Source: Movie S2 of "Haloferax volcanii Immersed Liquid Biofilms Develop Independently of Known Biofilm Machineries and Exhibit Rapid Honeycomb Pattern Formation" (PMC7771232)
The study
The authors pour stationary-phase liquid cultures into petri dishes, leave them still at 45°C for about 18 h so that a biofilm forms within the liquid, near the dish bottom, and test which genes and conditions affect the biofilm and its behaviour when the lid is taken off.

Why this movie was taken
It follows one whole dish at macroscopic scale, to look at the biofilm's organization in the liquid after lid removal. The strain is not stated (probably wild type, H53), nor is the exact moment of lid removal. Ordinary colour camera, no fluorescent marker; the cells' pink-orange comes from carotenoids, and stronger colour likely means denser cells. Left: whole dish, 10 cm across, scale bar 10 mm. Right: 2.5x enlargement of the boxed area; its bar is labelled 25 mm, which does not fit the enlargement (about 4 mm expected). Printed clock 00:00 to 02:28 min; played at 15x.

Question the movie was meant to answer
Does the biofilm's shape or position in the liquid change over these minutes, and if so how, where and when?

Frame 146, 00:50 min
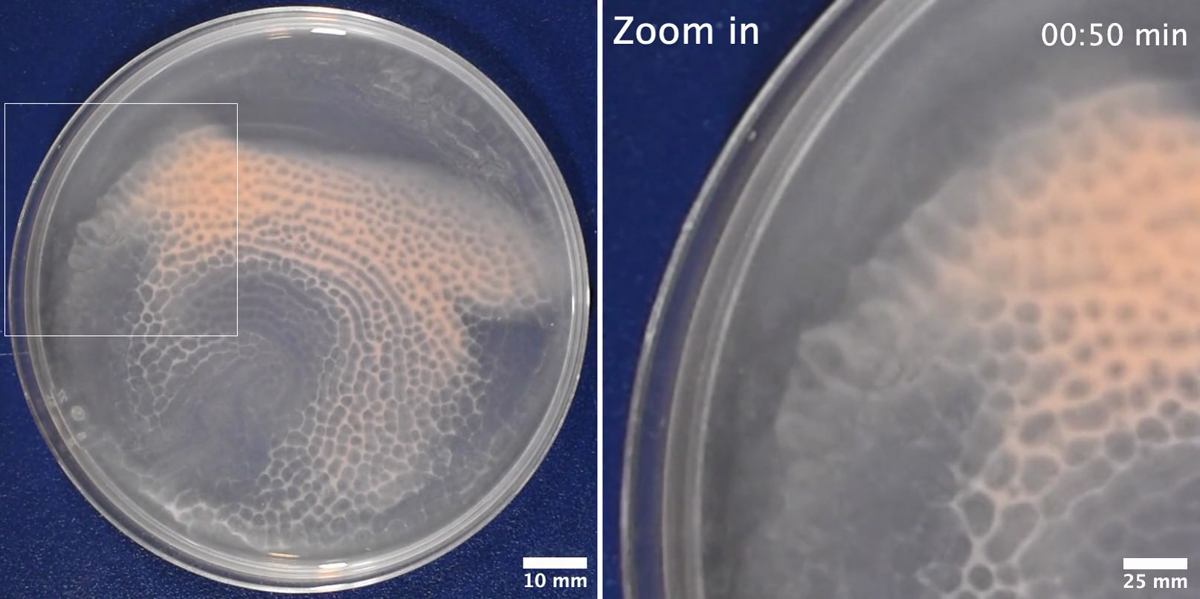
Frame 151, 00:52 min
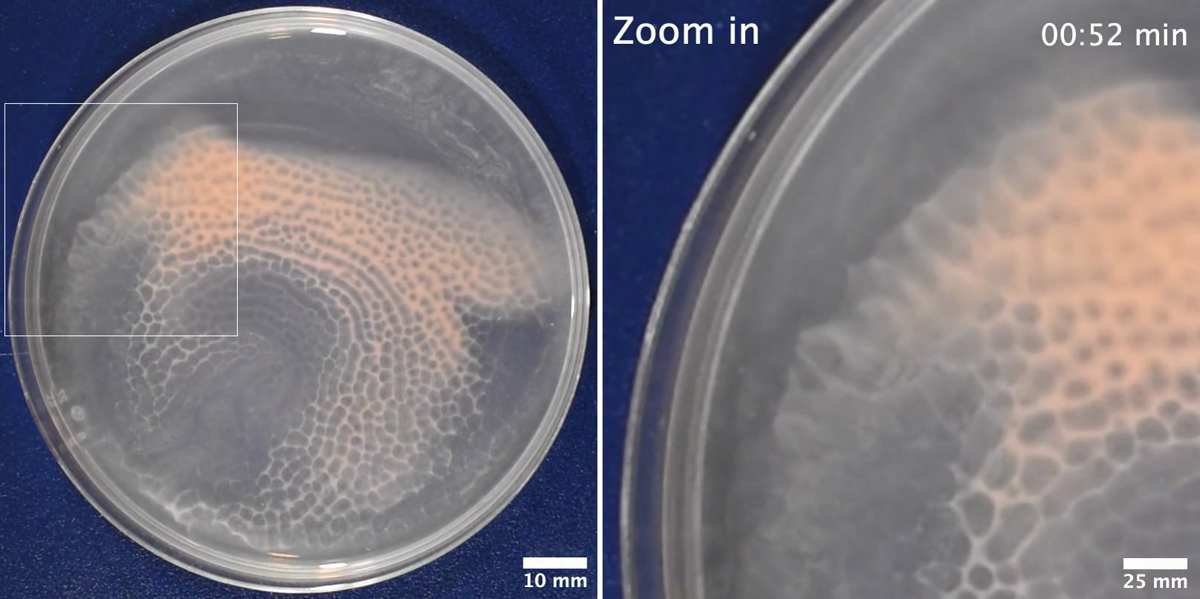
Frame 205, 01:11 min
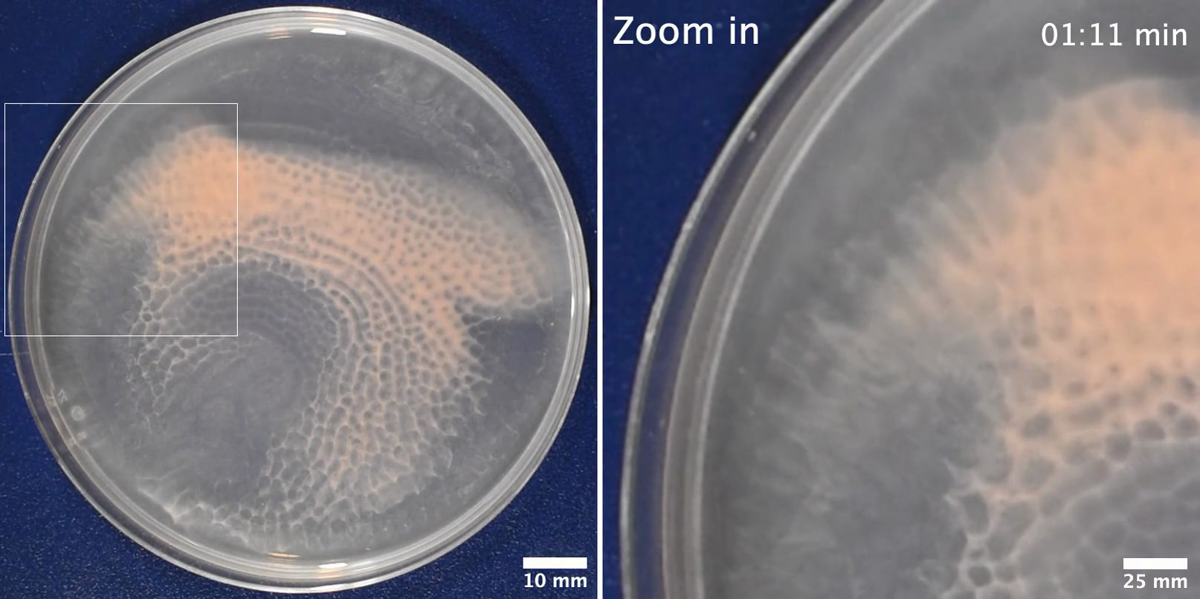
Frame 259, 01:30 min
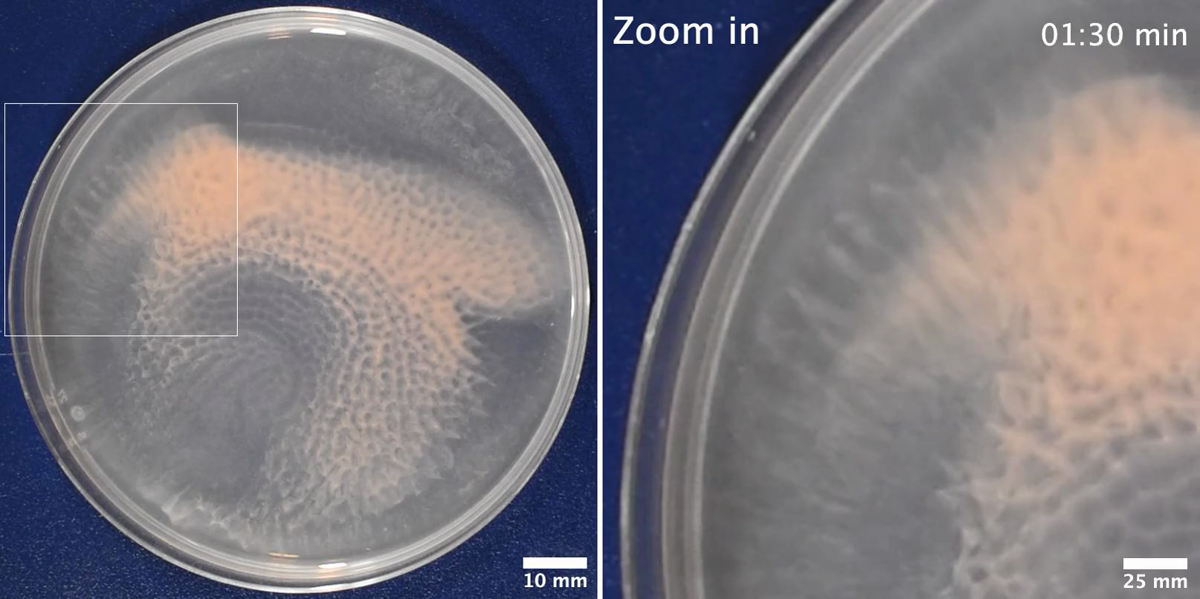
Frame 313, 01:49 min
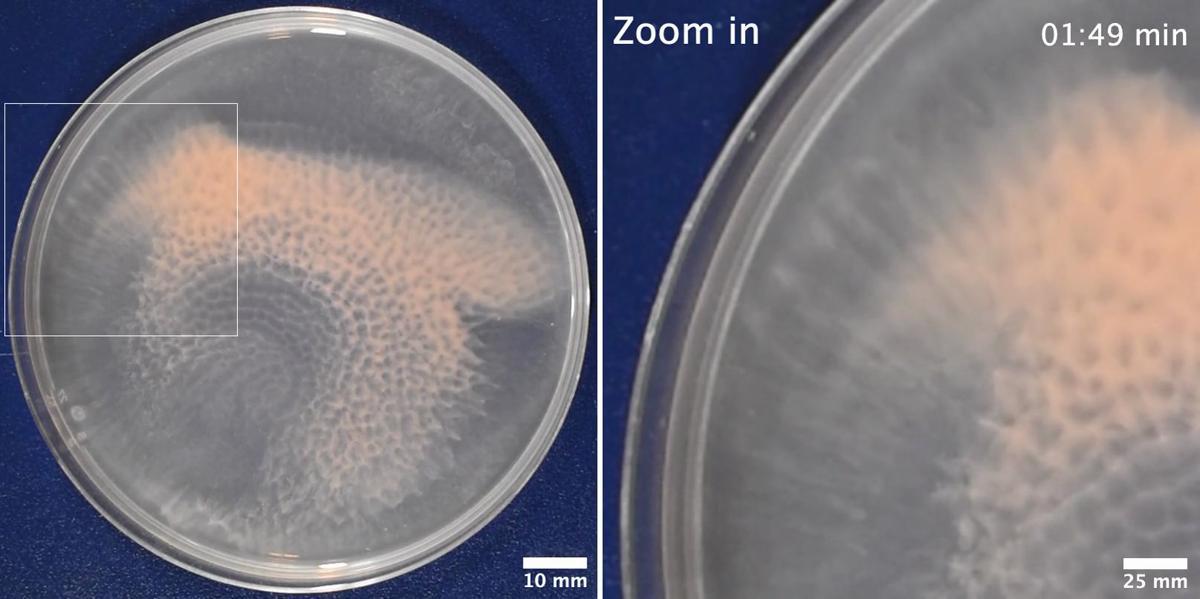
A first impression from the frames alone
The honeycomb is transient: walls broaden, fray and disperse within about a minute, one region after another. Seen: closed compartments on the flank open into strands and gaps in the bank lose contrast by about 01:11, while the sheet keeps compartments until about 01:30. Regions that patterned early also lose the pattern early. Inference: the flow that gathers cells later lifts or shears them out of the walls, with each region following a similar delayed sequence. Rapid dispersal of a biofilm without time for enzymatic matrix breakdown is unusual and implies weak cohesion.

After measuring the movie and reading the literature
Archaeal honeycomb fades and is partly redrawn
The honeycomb that appears in an archaeal liquid biofilm after its lid is removed frays within about a minute, early regions first, but outside the thin edges it does not vanish: in one dish 160 of 278 gaps seen at the end were new, and in a second dish 70 of 237 were.

After the lid is lifted, a smooth pink layer of Haloferax cells breaks into a honeycomb of cell-rich walls around pale gaps. The first reader saw the walls fray and disperse, early regions first. Fraying and order are real; dispersal describes only part of the dish. No side view, temperature record or lid-back test exists, so cause and cohesion stay untested.

Contrast, normalised to brightness, rises near 30 s, peaks around 45 s and falls to a plateau. The thin left flank patterns first (28 s) and has lost half by 45 s; bank and sheet follow at about 78 s where they cross half. Across patches, earlier onset goes with earlier loss (rho 0.50), above the 0.23-0.35 that arises merely because loss must follow onset. Lifetimes vary widely, and the arcs pattern early yet outlast the sheet.

In 444 of 919 patterned patches contrast never halves. Yet the pattern left behind is substantially different. In five boxes of this dish, 109 of 383 gaps present at 47 s survive to the end, and 160 of 278 end gaps were born after 01:00; a noise control gives 353 of 384 and 20 of 376. Concentric arcs blur at 01:20-01:30 and a fresh mosaic stands there later. Camera drift is below 0.2 px.

The second dish, Movie S1, limits this. It fades to the same kind of plateau, but 162 of 270 early gaps survive; 70 of 237 end gaps are new, mostly in two lobes (22/45 and 20/37) and few elsewhere (16/86, 12/69). Nor is there a general dip and return: only 321 of 798 patches in Movie S2 regain over 10% of their contrast. Partial, patchy remodelling is therefore the claim, not a complete second honeycomb.

Walls fade almost in place. At one rim of one dish, filaments move outward and inward through the same projected spot. With the paper's evidence that falling humidity triggers the pattern and motility mutants still make it, I infer passive overturning driven by evaporative cooling, at about 65%. The spacing is short for steady convection, which counts against it.

The paper already reports transience, spread from one or two sections, and dissipation 29 s after peak; it defines dispersal as outward distortion, and its 95 s image still shows gaps. I opened Figs 1-4 and S1-S5; none shows regional loss order or gap turnover. Evaporating ouzo films are the nearest non-living parallel. The main finding is ordinary for this paper; the turnover counts are a modest addition.

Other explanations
1. Same network stretched, coarsened or changing in height, with some gaps lost and found: about 18%. For: 60% of S1 gaps persist, spacing rises slightly, arcs overlap exceeds chance. Against: 160/278 late-born in S2 versus 20/376 in the noise control; gaps open in smoothed tissue.
2. One-way dispersal of a weakly cohesive biofilm (first reader; paper suggests dispersal): about 12% as the whole account. For: flank and margins lose the pattern for good; contrast recovers by over 10% in only 321 of 798 patches. Against: 444 of 919 patches never lose half. Weak cohesion is plausible but unmeasured.
3. Active cell behaviour or matrix breakdown: about 3%. Against: seconds-scale, mutants similar.
4. Exposure, focus or camera shift: about 2%. Disturbances exist at 47-52 s in S2, but drift is negligible and S1 also fades to a plateau.

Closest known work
Nearest: PMC7771232 (opened), the same phenomenon and movie; reports transience, spread and dissipation. Left as new: local onset-loss order, the plateau, and counts of gap replacement. PMC11831166 (opened, passages): evaporating ouzo films form thermal cells by evaporative cooling, then a second particle pattern by another mechanism; non-living, spacing 3-5 times depth. PMC12806025 (opened, passages): B. subtilis bioconvection lattice with birth and merging of plumes over about an hour, driven by swimming. PMC4180959 (opened, passages): H. volcanii biofilms reaggregate into moving web-like branches; no lid-triggered honeycomb in those passages.

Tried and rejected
Constant local lifetime: rejected (slope about 2, CV 0.46). Density as cause of early loss: initial brightness vs 75%-loss rho 0.06. Walls turning into gaps: late correlation is near zero or positive, not negative. Bulk sideways slumping: not seen inside the dish. Parallax from rising cells cannot be excluded for small outward drifts. A complete second network everywhere: withdrawn after S1 counts and the recovery count. My first tracking control only alternated two adjacent frames and was too weak; replaced by a noise control in a check, whose noise level is estimated. FFT wavelength (13 to 16 px) is secondary to gap counts. Checks failed technically. The search covers open-access titles and abstracts only.

